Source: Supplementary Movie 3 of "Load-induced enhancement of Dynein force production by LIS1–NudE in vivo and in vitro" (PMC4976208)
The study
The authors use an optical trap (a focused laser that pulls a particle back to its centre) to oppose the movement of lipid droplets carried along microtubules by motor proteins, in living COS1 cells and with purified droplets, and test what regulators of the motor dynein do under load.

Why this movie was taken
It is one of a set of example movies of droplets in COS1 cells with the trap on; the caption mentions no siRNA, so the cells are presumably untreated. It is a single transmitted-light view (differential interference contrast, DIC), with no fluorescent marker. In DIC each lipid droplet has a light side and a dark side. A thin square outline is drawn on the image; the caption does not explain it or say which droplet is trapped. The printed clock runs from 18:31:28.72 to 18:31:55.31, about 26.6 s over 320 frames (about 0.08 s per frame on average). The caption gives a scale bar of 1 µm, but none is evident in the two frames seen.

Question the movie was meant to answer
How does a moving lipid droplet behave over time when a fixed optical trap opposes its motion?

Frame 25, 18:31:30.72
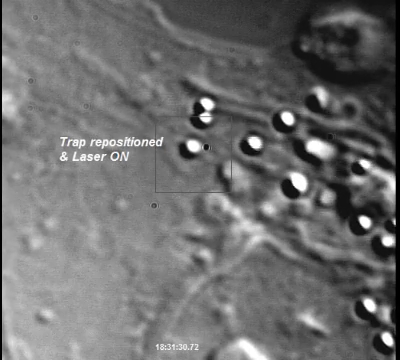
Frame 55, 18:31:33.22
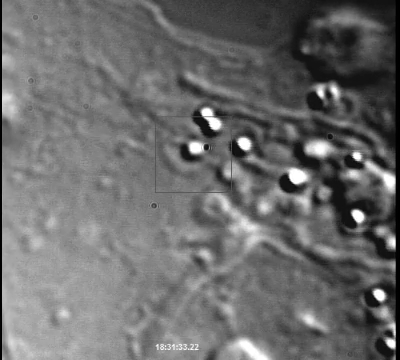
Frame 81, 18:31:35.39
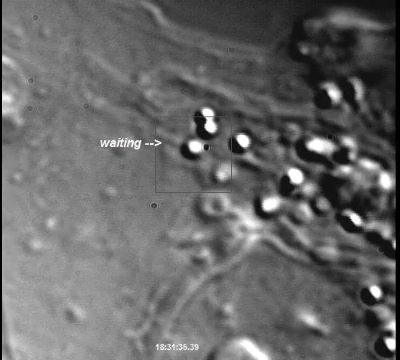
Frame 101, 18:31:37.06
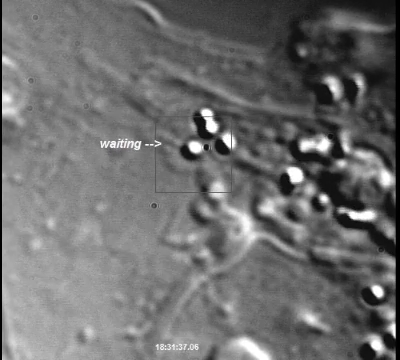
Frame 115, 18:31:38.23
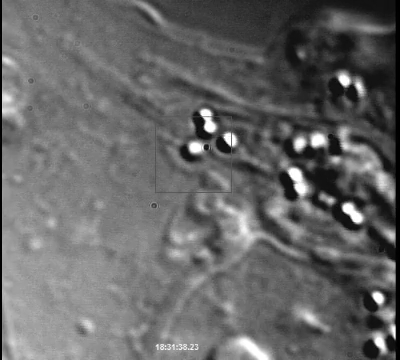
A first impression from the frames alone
The outer zone loses most of its droplets, so the trapped droplet's switch from outward to inward pulling may follow a local bias and not load alone. Just after laser-on, about seven droplets occupy the outer zone: the runner, the touching pair, two neighbours and a second close pair. By the last frames only the trapped droplet and one neighbour clearly remain there, and a cluster of four or more droplets lies at the crowded side. Several inward runs account for the loss, and the clearest long outward run of an untrapped droplet (around frames 237-247) reverses. The trapped droplet itself ran outward before trapping, made plus-end tries first, and later gave its strongest pull inward. The notes treat these as separate events. Together they raise an alternative to load-induced dynein enhancement: dynein may have come to dominate across this region during the recording. Chance, a normal inward bias in this cell, or an effect of laser light or heat are all possible. The count is from the frames; the cause is inference.

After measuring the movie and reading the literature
Two droplet departures, not a proven regional switch
Fewer oil droplets lie near the trapped droplet at the end because one droplet and one joined pair (two departures in one cell) travelled inward, and counts of inward and outward moves do not show the surrounding droplets turning inward together, although a small local effect cannot be ruled out.

The deciding controls, with the laser off or aimed away from droplets, are not among the paper's movies, so cause cannot be tested. What can be tested is whether neighbours turned inward together as the trapped droplet changed from outward to inward pulling.

The thinning is real but smaller than described. Three droplets leave, in two events, in one cell. One neighbour departs in frames 10-46. A touching pair slides over another neighbour from about frame 150 and runs inward from about frame 178. The second 'close pair' was never in the outer zone. The other neighbour goes in, then out, and stays beside the trap. A fixed landmark rules out stage drift after frame 9.

One departure fits the idea and one does not. The first happened while the trapped droplet was pulling outward. The second overlaps its strong inward pull, frames 181-222. With the trapped droplet excluded, large moves are 10 inward and 5 outward in the first half, and 10 and 4 in the second (p=1.00). Trap displacement and local velocity are weakly related overall (r=0.30, shift p=0.26) and opposed before the pull. Against this, 9 of 10 large moves in frames 178-250 are inward. That window was chosen afterwards and droplets can be counted more than once, but a brief local bias is not excluded.

None of three other normal-cell movies shifts inward from first to second half. The LIS1-knockdown movie does, nominally (2 in, 3 out, then 12 in, 1 out; p=0.04, uncorrected), but 7 of the 12 late moves lie on a sagging bright body rather than on distinct droplets.

In the parts I read, the paper does not discuss these neighbours. Across many droplets it shows that the share of attempts toward the minus end stays near 63-66% (Fig. 1i), analyses minus attempts after plus attempts (Fig. 1h), and finds minus persistence growing (Fig. 3c; Supplementary Fig. 3a). The last plus attempt in Supplementary Fig. 3b is also longer, 35% over 4 s against 17% at first, which is less clear-cut than the text. Plus-then-minus order also occurs in NudE/L knockdown traces, so order alone means little. Trapped phagosomes choose direction like a coin toss.

My reading is ordinary two-way traffic with a chance overlap. Crowding beside the trap just before both inward events remains an untested alternative, seen once.

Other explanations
Regional switch to dynein around the pull (about 8%): for, 9 inward/1 outward in frames 178-250, pair's run overlaps the pull; against, no half-to-half change (p=1.00), 0 of 3 other normal-cell movies shift, the first window is already strongly inward, and Fig. 1i is flat.
Local mechanical coupling or attraction to the trap (about 17%): for, the pair and neighbour moved toward the trap and packed beside it, the pair slid over the neighbour just before running, and the inward pull began about frame 181; against, the trapped droplet stayed visibly separate and was pulled right-down while the pair ran right and slightly up. Not tested by any control.
Laser light or heat (about 4%): no laser-off file. The paper's loss of adaptation on LIS1 or NudE/L knockdown argues against simple heating in general, not in this cell.
Focus loss (about 1%): rejected for the 3 departed droplets, which are followed to the crowded side.

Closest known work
Nearest opened: PMC4976208 (source): same assay and P-to-M sequences, direction share constant with attempt number; it does not measure neighbours. PMC5954897 (opened, passages): trapped phagosomes choose dynein or kinesin like a memoryless coin toss; same random order, different cargo, neighbours not measured in the passages read. PMC6335402 (opened, passages): repeats droplet force adaptation in COS-1 cells, ties it to CDK5 and 14-3-3ε; no local-bias test in the passages read. PMC10662051 (abstract only): vesicles with both motors reverse without regulators. Left as new: only the neighbour tracking in this one movie, which gives no positive finding.

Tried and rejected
Peak count in the outer zone (8 at frame 11 to 3 at 311): includes dim texture. Nearest-peak tracking: swapped identities and stuck on fixed spots; replaced by template tracking with overlays. Drift: bottom landmark steady; the 'spindle' and 'left' landmarks gave shifts of a few px, probably because their texture itself changes. First comparison-movie flux mixed texture with droplets; repeated with a contrast cut and the trapped droplet excluded in the main movie. The cut still admits some non-droplet texture, as Movie 13 showed. Inward axes in the other movies were set by eye. The detector can register a bias: Movie 5 gave 0 inward/7 outward in three consecutive windows.

